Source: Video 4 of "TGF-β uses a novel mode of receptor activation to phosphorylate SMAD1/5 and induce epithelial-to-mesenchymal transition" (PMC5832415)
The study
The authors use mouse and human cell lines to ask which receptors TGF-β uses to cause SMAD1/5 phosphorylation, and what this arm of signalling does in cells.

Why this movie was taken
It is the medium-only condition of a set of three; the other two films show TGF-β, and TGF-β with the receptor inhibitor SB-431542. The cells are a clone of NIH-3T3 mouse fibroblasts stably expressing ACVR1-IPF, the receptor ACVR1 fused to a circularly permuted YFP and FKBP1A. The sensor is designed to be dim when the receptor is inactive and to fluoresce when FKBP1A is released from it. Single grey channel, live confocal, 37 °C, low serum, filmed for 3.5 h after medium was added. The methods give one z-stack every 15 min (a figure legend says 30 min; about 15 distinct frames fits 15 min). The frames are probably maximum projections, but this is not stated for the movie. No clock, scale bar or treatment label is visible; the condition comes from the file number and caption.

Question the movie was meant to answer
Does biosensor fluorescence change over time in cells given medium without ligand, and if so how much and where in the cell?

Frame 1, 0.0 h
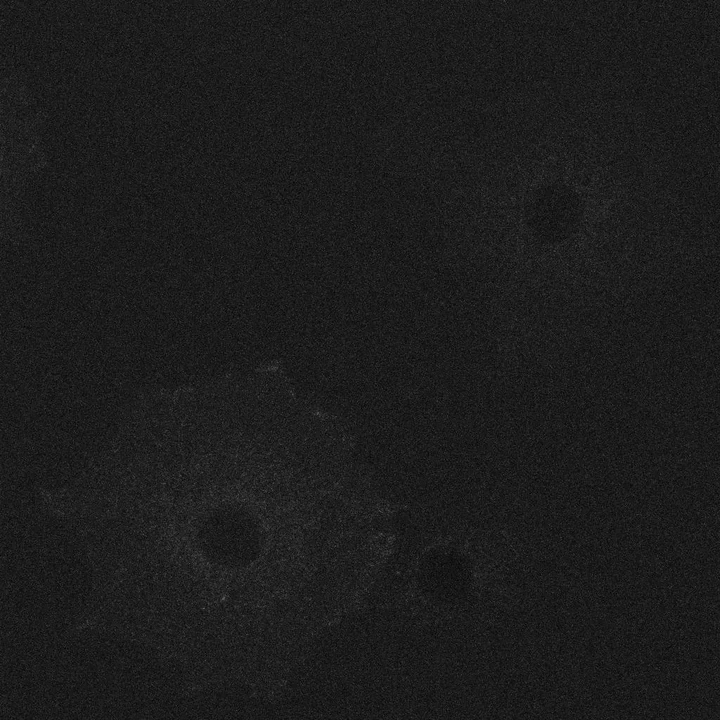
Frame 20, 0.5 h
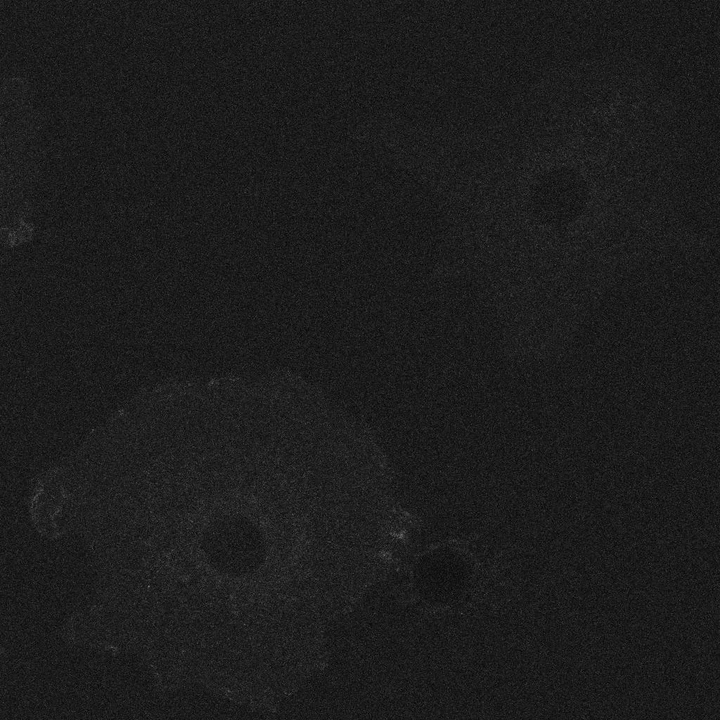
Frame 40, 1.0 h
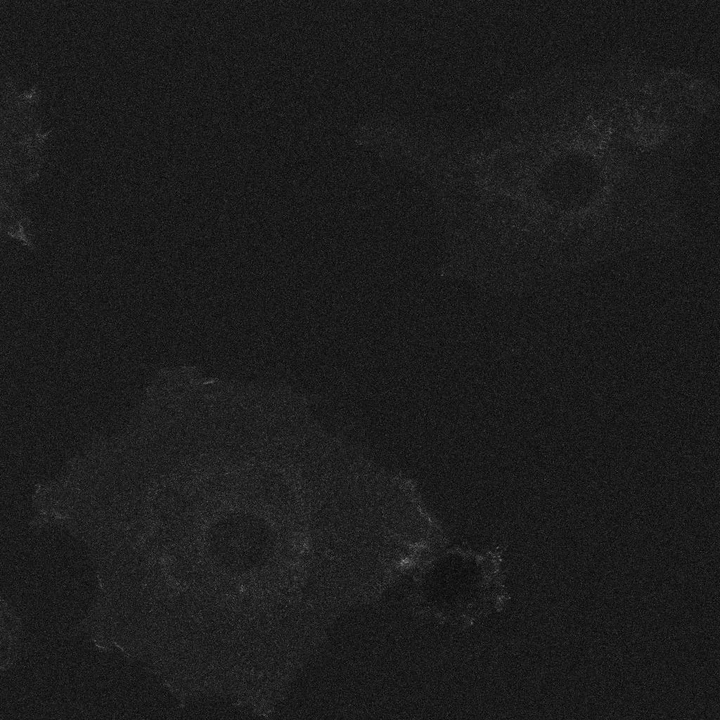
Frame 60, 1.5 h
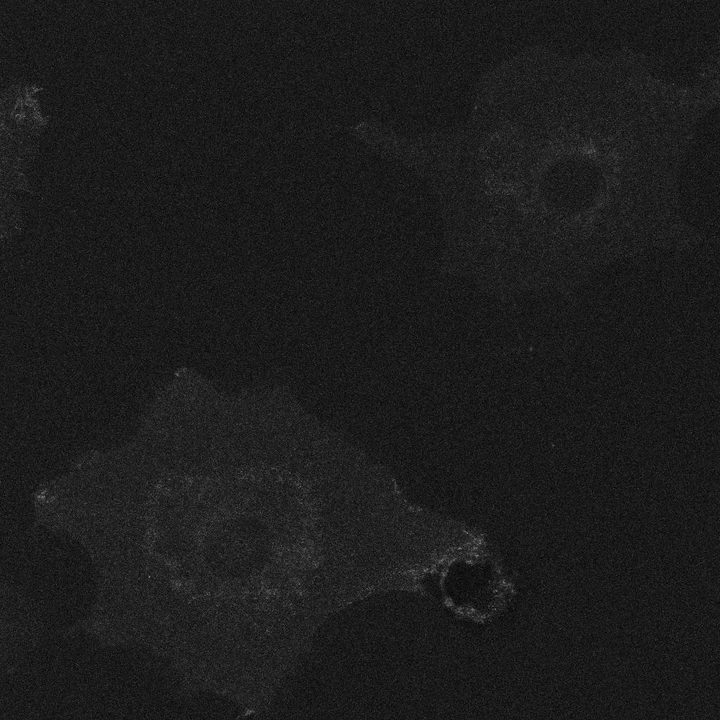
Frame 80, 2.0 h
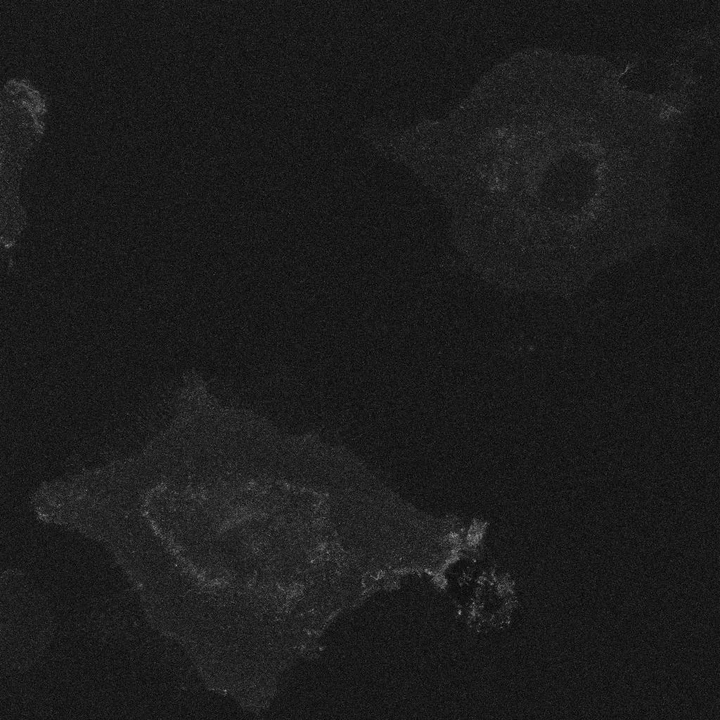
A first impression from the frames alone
ACVR1 sensor rises several-fold in two separate cells given no ligand. Seen: both flat lamellae go from barely above background to clearly bright, about 4.6 to 4.7-fold above background by the earlier measurements, while the large cell contracts and the distant cell spreads, rounds and lobes out. Known: the sensor is designed to be dim while FKBP1A holds ACVR1. Inference: residual serum ligand, ligand made by the cells, spontaneous FKBP1A release, continued sensor synthesis or slow optical drift could all produce the shared rise. It matters because it sets the baseline for the ligand film; in absolute terms the rise is small, and the folds are rough because the start is close to background.

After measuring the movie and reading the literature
Receptor sensor brightens slowly even without added ligand
In one film without added ligand, both fully visible fibroblasts carrying a receptor-activity sensor brighten severalfold over background in 3.5 hours, which the paper's caption already calls a modest gradual rise; why they brighten is untested.

What could not be tested comes first: nothing here separates receptor activation from sensor supply, depth or shape change. That needs a release-dead or constitutive sensor, an ACVR1 inhibitor, cycloheximide and raw stacks.

The observation holds. In one film of 15 distinct images, 2 of 2 well-framed NIH-3T3 cells gain light over local background with no added ligand: the large cell 2.8-fold, the distant cell about sixfold but from a start near background. An empty box shows no gain. Three partly framed objects also brighten, though cells moving into their boxes may contribute. Flat lamellae rise too, 3.9 to 14.6 levels in the large cell.

The fold is soft. Background falls from 27.4 to 23.5, supplying over a third of the large lamella's apparent gain; with the dark hole as zero that gain is about 1.65-fold. Both nuclei also fill in, suggesting a change in imaged depth or cell shape. Against simple defocus, the large cell's edge is sharp from the start and raw cell-box values rise while the empty box falls.

Companion films limit the claim. With TGF-beta, 6 of 6 boxed cells rise. With TGF-beta plus SB-431542, 4 of 6 rise, one is flat and one falls to about a third. The central SB pair gain about 1.7-fold over background, but their raw box values drop, and the one nucleus followed stays dark. So a slow rise is common but not universal, and part of it may not need TGFBR1 kinase (inference). One field per condition cannot settle that. MDCKII cells in medium rise only slightly.

The paper already reports this film as 'a modest and gradual increase'. Its fibroblast plot nevertheless shows untreated cells near zero and SB cells below zero. Background loss could explain the difference: uncorrected whole-image changes are -0.12, +6.2 and -2.65 for medium, TGF-beta and SB, and corrected ones +3.8, +8.8 and +0.76. Plotted curves lie nearer the uncorrected values in 6 of 6 films, but convincingly in only two. Raw means inside the SB cells also fall, so the negative curve is not decisive. Methods mention no background subtraction; plotted points average three fields and I have one.

Verdict: a real brightening already stated in the caption, with an uncertain fold and an untested cause. The remaining lead is a possible, unproven masking of it in the published plot; TGF-beta still gives the largest rise.

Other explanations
1. Stack depth drift or shape change (about 35% as a substantial contributor). For: both nuclei fill in (big 0.1 to 20.8, far -1.6 to 9.3) and medium background above the dark hole falls from about 6.6 to 2.7. Against: big cell's edge is sharp from the start; in the SB film the one nucleus followed reliably stays dark (-1.0 to 1.9), although its background falls similarly. Nuclear filling is thus not common to all films.
2. Medium bleaching or other background loss: for, background falls in 3 of 3 NIH-3T3 films; against as sole cause, raw big-cell box rises +3.5 and far-cell box +1.26 while the empty box falls -3.4.
3. Contraction: may brighten the big cell late, but total light rises 2.8x, and the far cell does not contract this way.
4. Serum or self-made TGF-beta through TGFBR1 (about 15% as main cause): for, the rise in medium exceeds that with SB and 0.5% serum was present at least in the overnight starvation; against, a partial rise persists with SB. Different fields and starting brightness prevent a fair comparison.
5. A common gain change: excluded as sole cause, since background and cells move in opposite directions.

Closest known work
Nearest: PMC5832415 (opened), the same film; its caption reports the rise. Left as new: only measured size, per-cell counts, and a possible background effect on its plot. PMC9885706 (opened): FKBP12 controls ALK2 (ACVR1); FK506 without added BMP gave SMAD1/5/8 activation in some experiments, ascribed to serum or endogenous ligand. It shares the baseline problem but differs in cells, readout and drug use. PMC3528736 (opened): medium vitamins speed EGFP bleaching; passages read do not show medium background fading. PMC7911104, PMC8280795: search results only, not opened. Original sensor paper (Michel et al., 2011): not returned by searches, not read.

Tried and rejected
A rise in every fibroblast: rejected, in the SB film 1 of 6 falls and 1 is flat. My earlier view that the negative SB curve needs whole-image averaging: withdrawn, raw cell means fall too. Gross defocus of the big lamella: edge sharp early. Contraction alone: total light rises. Common display gain: opposite directions. Nuclear filling as a shared drift sign: not seen in the SB nucleus followed; the upper SB nucleus was not tracked correctly, so no result. Noise shape did not settle whether frames are projections. Video 2's field mean (+4.2) misses its plotted +7.4.

